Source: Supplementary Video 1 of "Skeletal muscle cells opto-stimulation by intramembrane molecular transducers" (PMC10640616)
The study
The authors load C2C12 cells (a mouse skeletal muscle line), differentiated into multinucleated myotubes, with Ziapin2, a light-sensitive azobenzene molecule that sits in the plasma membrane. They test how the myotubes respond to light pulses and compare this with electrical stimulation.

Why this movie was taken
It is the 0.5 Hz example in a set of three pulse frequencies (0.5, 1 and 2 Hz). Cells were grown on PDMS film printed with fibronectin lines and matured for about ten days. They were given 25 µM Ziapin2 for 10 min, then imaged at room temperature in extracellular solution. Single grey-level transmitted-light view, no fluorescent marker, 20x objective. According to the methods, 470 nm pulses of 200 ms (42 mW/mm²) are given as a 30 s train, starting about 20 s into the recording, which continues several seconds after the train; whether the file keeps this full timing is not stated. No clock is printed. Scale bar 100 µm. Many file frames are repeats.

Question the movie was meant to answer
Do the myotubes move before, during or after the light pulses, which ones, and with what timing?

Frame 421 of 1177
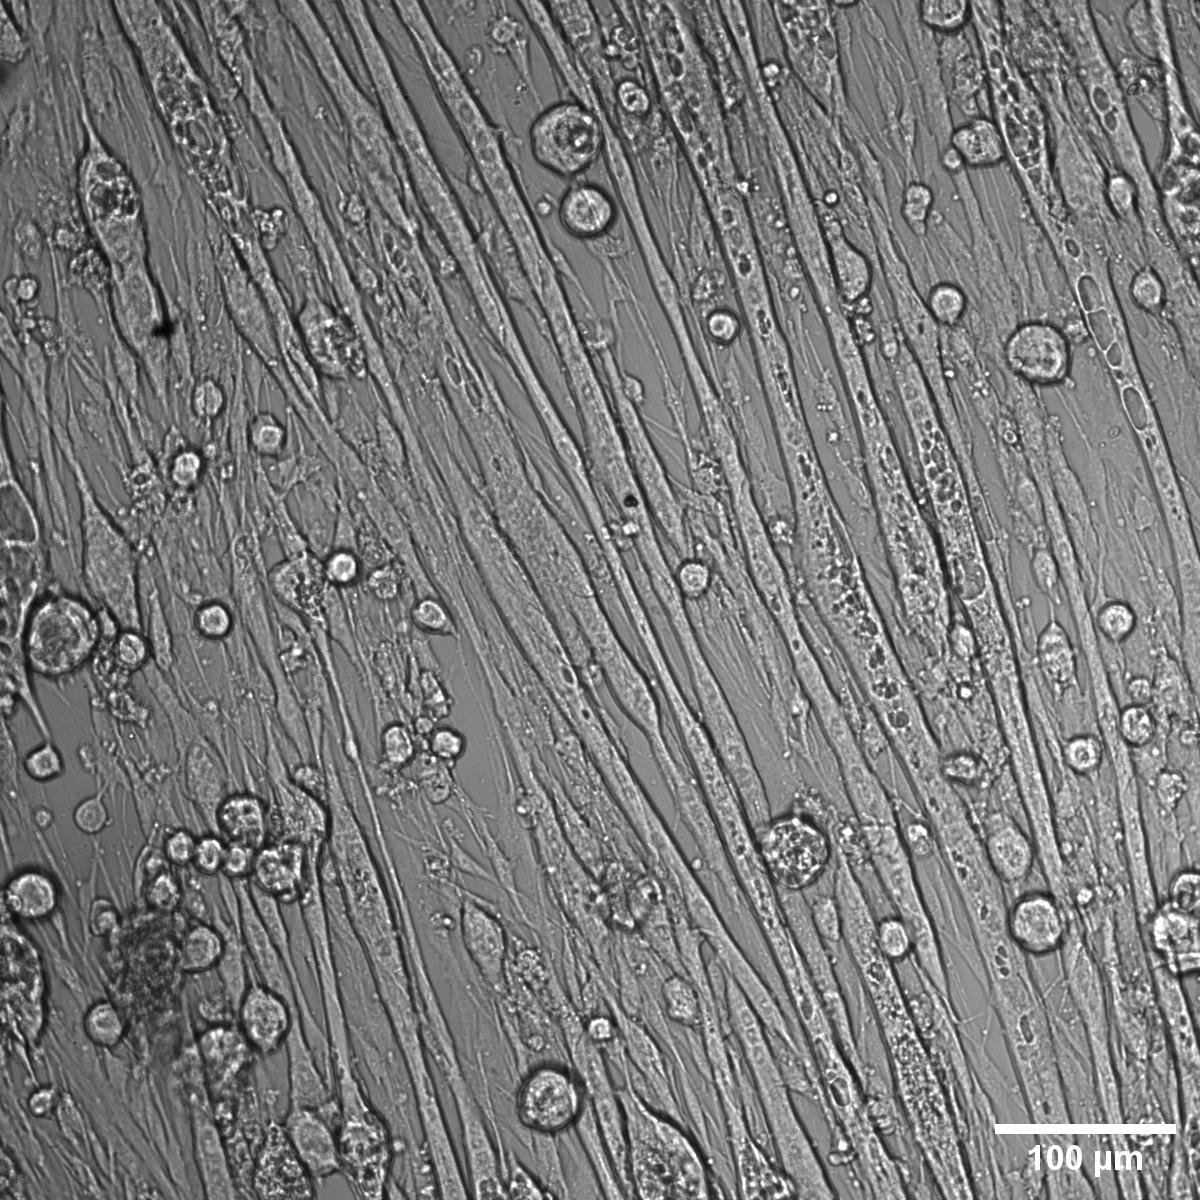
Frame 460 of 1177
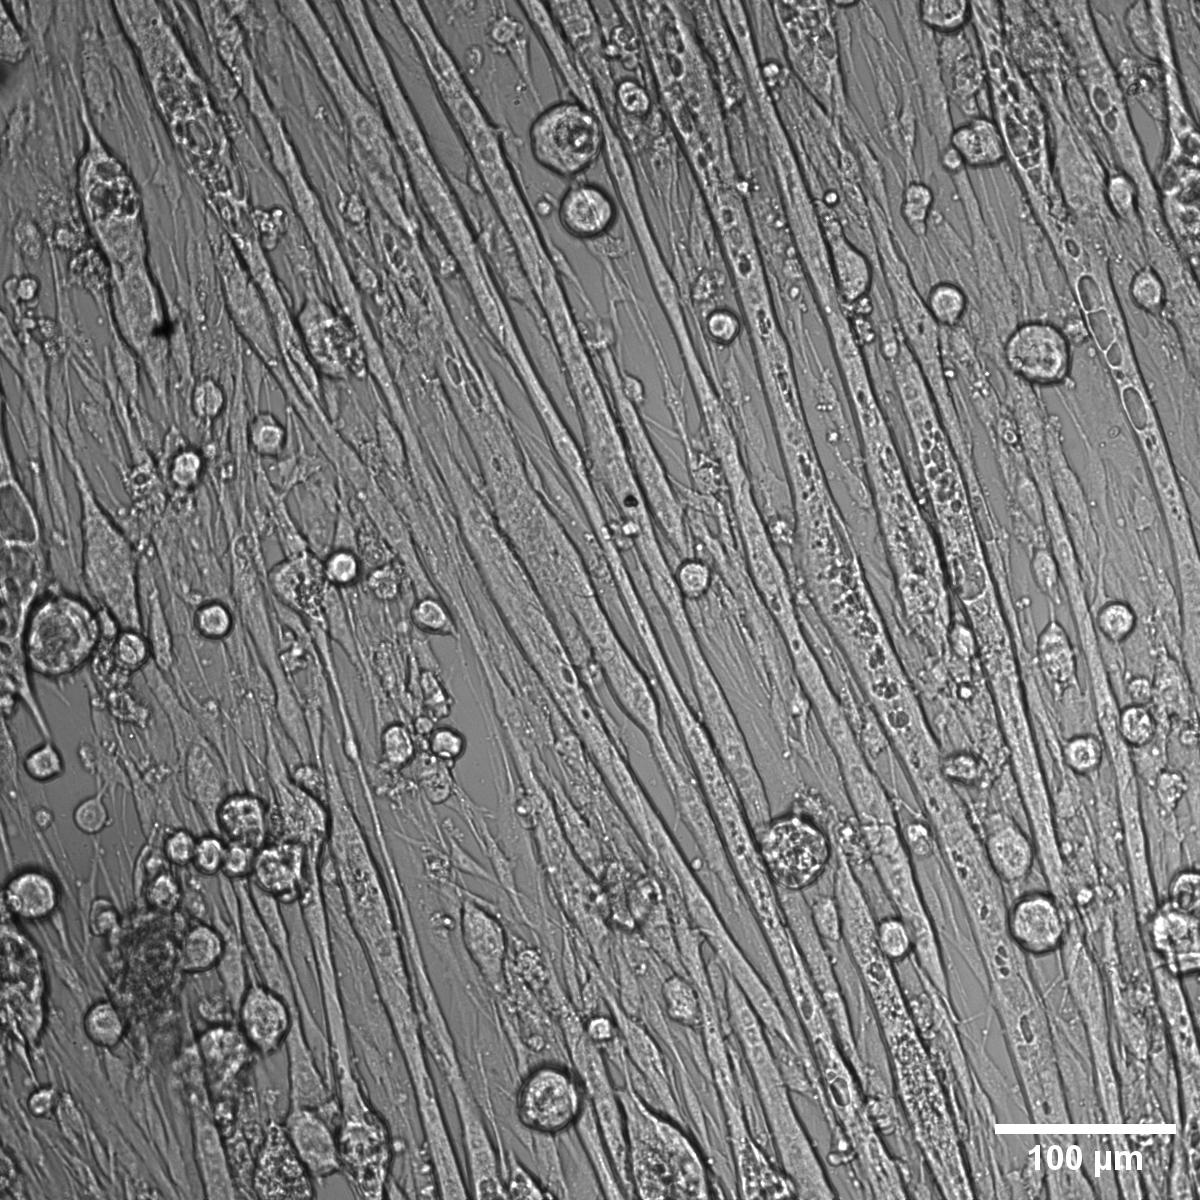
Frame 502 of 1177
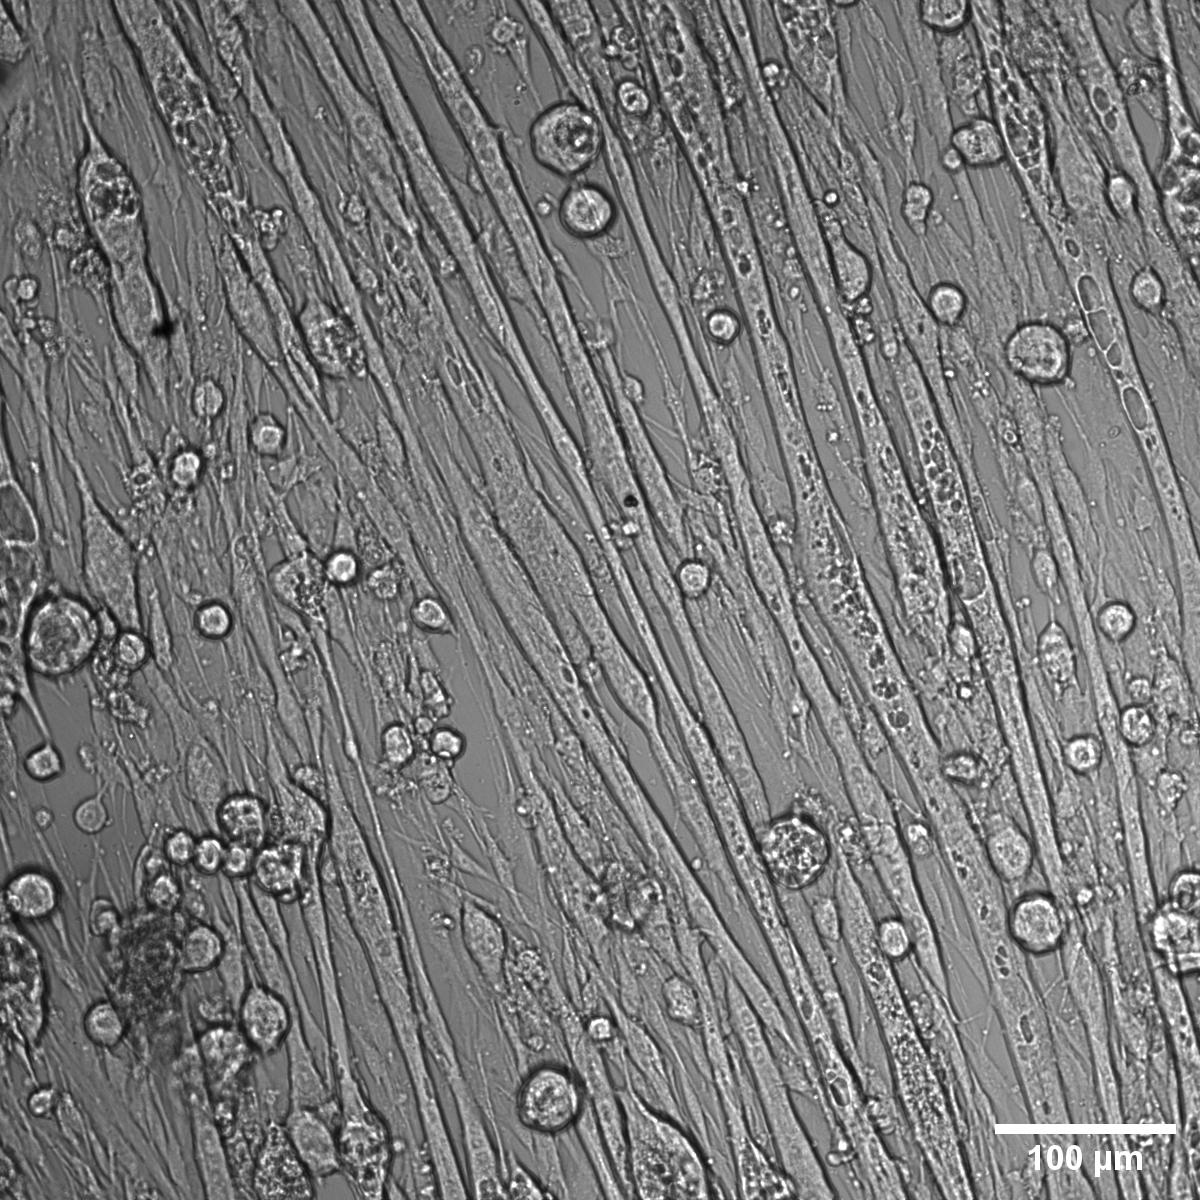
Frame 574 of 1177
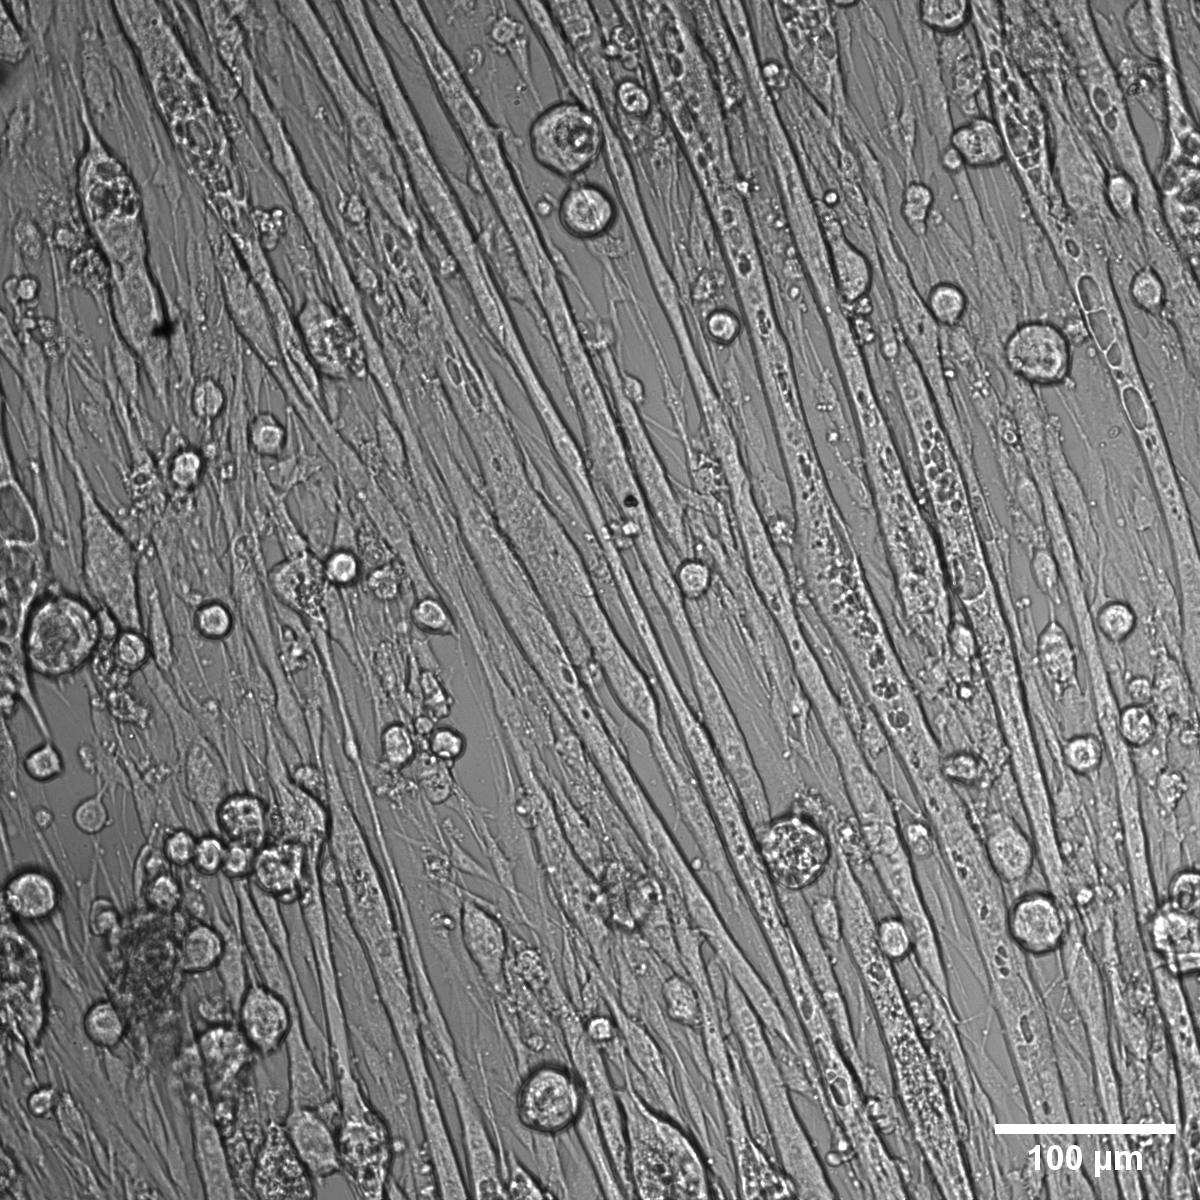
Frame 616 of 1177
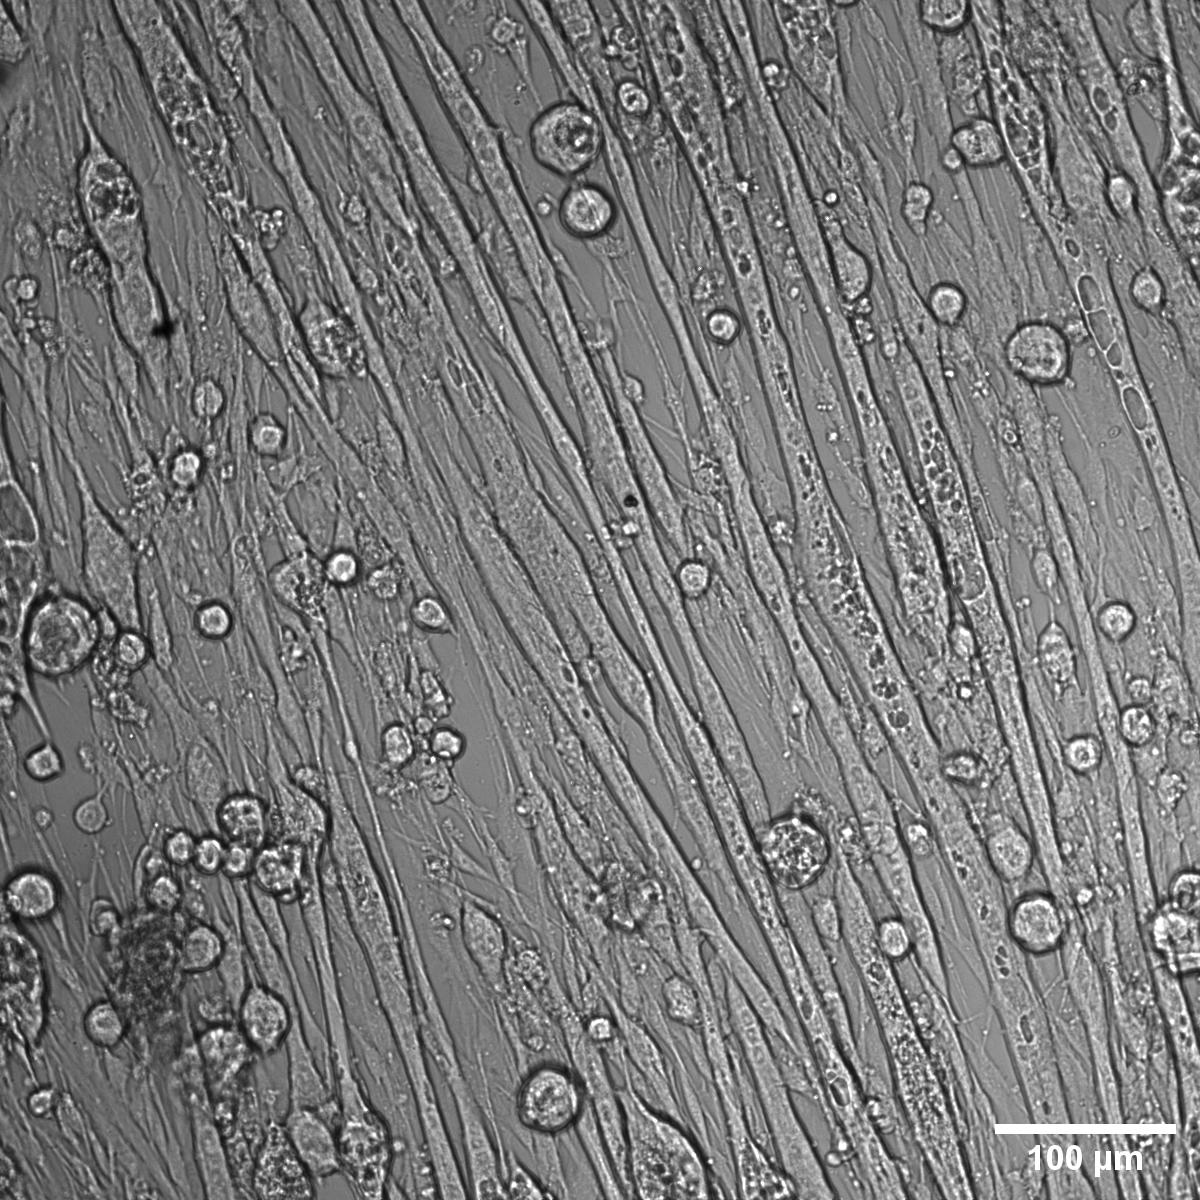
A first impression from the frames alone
Resting position ratchets with each twitch while twitch size stays the same. Frames: the relaxed position creeps toward shortening by about 0.4 µm after the first twitch, 1 µm after four, 1.4 µm after eight and about 2 µm by the end of the train, while the excursion stays at about 3.6–4.0 µm. The peak position must therefore move by about the same amount as the rest position. Inference: incomplete relaxation toward a fixed limit of shortening should make later excursions smaller. Constant excursions from a moving baseline fit better with the fibre, its anchorage or the fibronectin/PDMS contact yielding a little with each pull. Residual activation is not excluded if the fibre is far from its limit. This would be stepwise remodelling of adhesion driven by single twitches.

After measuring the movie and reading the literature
Light-paced muscle cells relax less each twitch
In three paced recordings, cultured muscle fibres stayed slightly more shortened after repeated light-triggered twitches of roughly unchanged size, then partly relaxed afterwards, an effect the authors' own plots already show without comment.

No test here can name the cause: there is no calcium signal, myosin block, bead or adhesion marker. What is seen is a movement.

When these myotubes are paced with light they do not return fully to their starting length. In the main movie 37 of 37 strongly twitching patches, from three fibres or so, end the train displaced in the shortening direction. At the lower bulge of the central fibre the rest position moves 0.50 µm after one twitch, 1.15 after four, 1.66 after eight and 2.50 after fifteen, while the twitch stays at 3.8–4.35 µm and the peak advances. The reader's numbers hold. Still cells stay put. The offset recurs in 28 of 36 patches at 1 Hz and 23 of 26 at 2 Hz, and a free-standing film also keeps an offset. Constant twitch size is looser: within 20% in 29 of 37, 32 of 36 and only 15 of 26.

The proposed stepwise adhesion remodelling is not established. After every train, all patches were slipping back by file end. One fibre that missed a pulse lost part of its offset, then regained it. The climb weakens with rate: still rising late in 35 of 37 patches at 0.5 Hz but 11 of 26 at 2 Hz. These fit slow, incomplete relaxation. Yet fading alone is insufficient: it under-predicts what remains, an offset persists at file end in most patches, and a paused myotube in the authors' Fig. S4 holds its offset almost flat. A lasting part exists, of unknown origin. Spots beside the bulge barely move (7 of 8 within 0.1 µm), which argues against creep of the film, although nothing directly under the fibre was measured.

In one of three fibres the offset is concentrated at a bulge above a thin tail, which stretches while its far part stays in place. A weak neck or local peeling could add to the effect there. Stretched weak segments and poor adhesion to printed PDMS are both known, but neither is shown here.

The source paper already plots the climb: Fig. 3b from this very field, S3a, c, d, e and S4; S3b shows the reverse, and one S4 myotube has shrinking twitches. The passages I read never comment on it. What is left is direction, a map along one fibre and a comparison of rates: a useful caution for baseline handling, of modest interest.

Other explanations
1. Residual activation as main cause (0.3) or passive cell viscoelasticity (0.4): not separable. At 1 Hz another lab saw calcium transients of similar amplitude, with summation only at higher rates, mildly against calcium at 0.5 Hz; the near-flat hold in S4 is also mildly against it.
2. Adhesion slip or a yielding neck at the central bulge (0.15 main cause, 0.35 contributor; 1 of 3 fibres). For: offset/twitch 0.58–0.76 there against about 0.2–0.4 over most of that fibre, late steps of about 0.12 µm per pulse, only 19% recovery. Against: fibres without this feature also show offsets. Not tested: adhesion.
3. PDMS creep (0.05): neighbouring spots stay within ~0.15 µm, but those spots are cells or background and no bead sits under the fibre.
4. Sliding of the lower end (0.05): tail patches at y>780 twitch 0.5–1.1 µm with offsets within ~0.2 µm. The other end was not followed to its tip.
5. Direct light effect without twitching (0.03): still patches do not shift, though their dye load is unknown.
6. Drift or tracking error (<0.01): checks.

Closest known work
PMC10640616 (source, opened): nearest. Same effect plotted in Fig. 3b, S3a,c,d,e and S4, without comment in passages read. Left over: the sign, the map along one fibre, still-cell controls, comparison across three rates.
PMC4726327 (passages opened): paced C2C12; sarcomere lesions stretch passively while neighbours shorten, forming over tens of minutes; tetanus relaxed immediately. Similar to a weak stretched segment, different time scale.
PMC4924097 (passages opened): C2C12 delaminate from fibronectin-printed PDMS; supports weak adhesion, no twitch data used.
PMC5593883 (passages opened): calcium in light-paced C2C12; calcium, not position.
PMC10427763 (passages opened): light-paced myotube displacement over 2 s; no ratchet in passages read.
PMC9984557 (abstract only): Ziapin2 pacing of cardiomyocytes.

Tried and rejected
Drift/tracking artefact: rejected. Fixed peak with moving rest as the general rule: rejected (peak moved with rest in 28 of 37 main patches, 27 of 36 and 19 of 26 in the others), though 3, 1 and 6 patches go the other way. Strictly constant twitch size: not held at 2 Hz or in S4. Pure power-law or short-decay relaxation: under-predicts or fits poorly. A check µm scale wrong, discarded. A check gave no output and was rerun. My earlier statement that all spots by the bulge stay within 0.1 µm was too strong: 7 of 8.

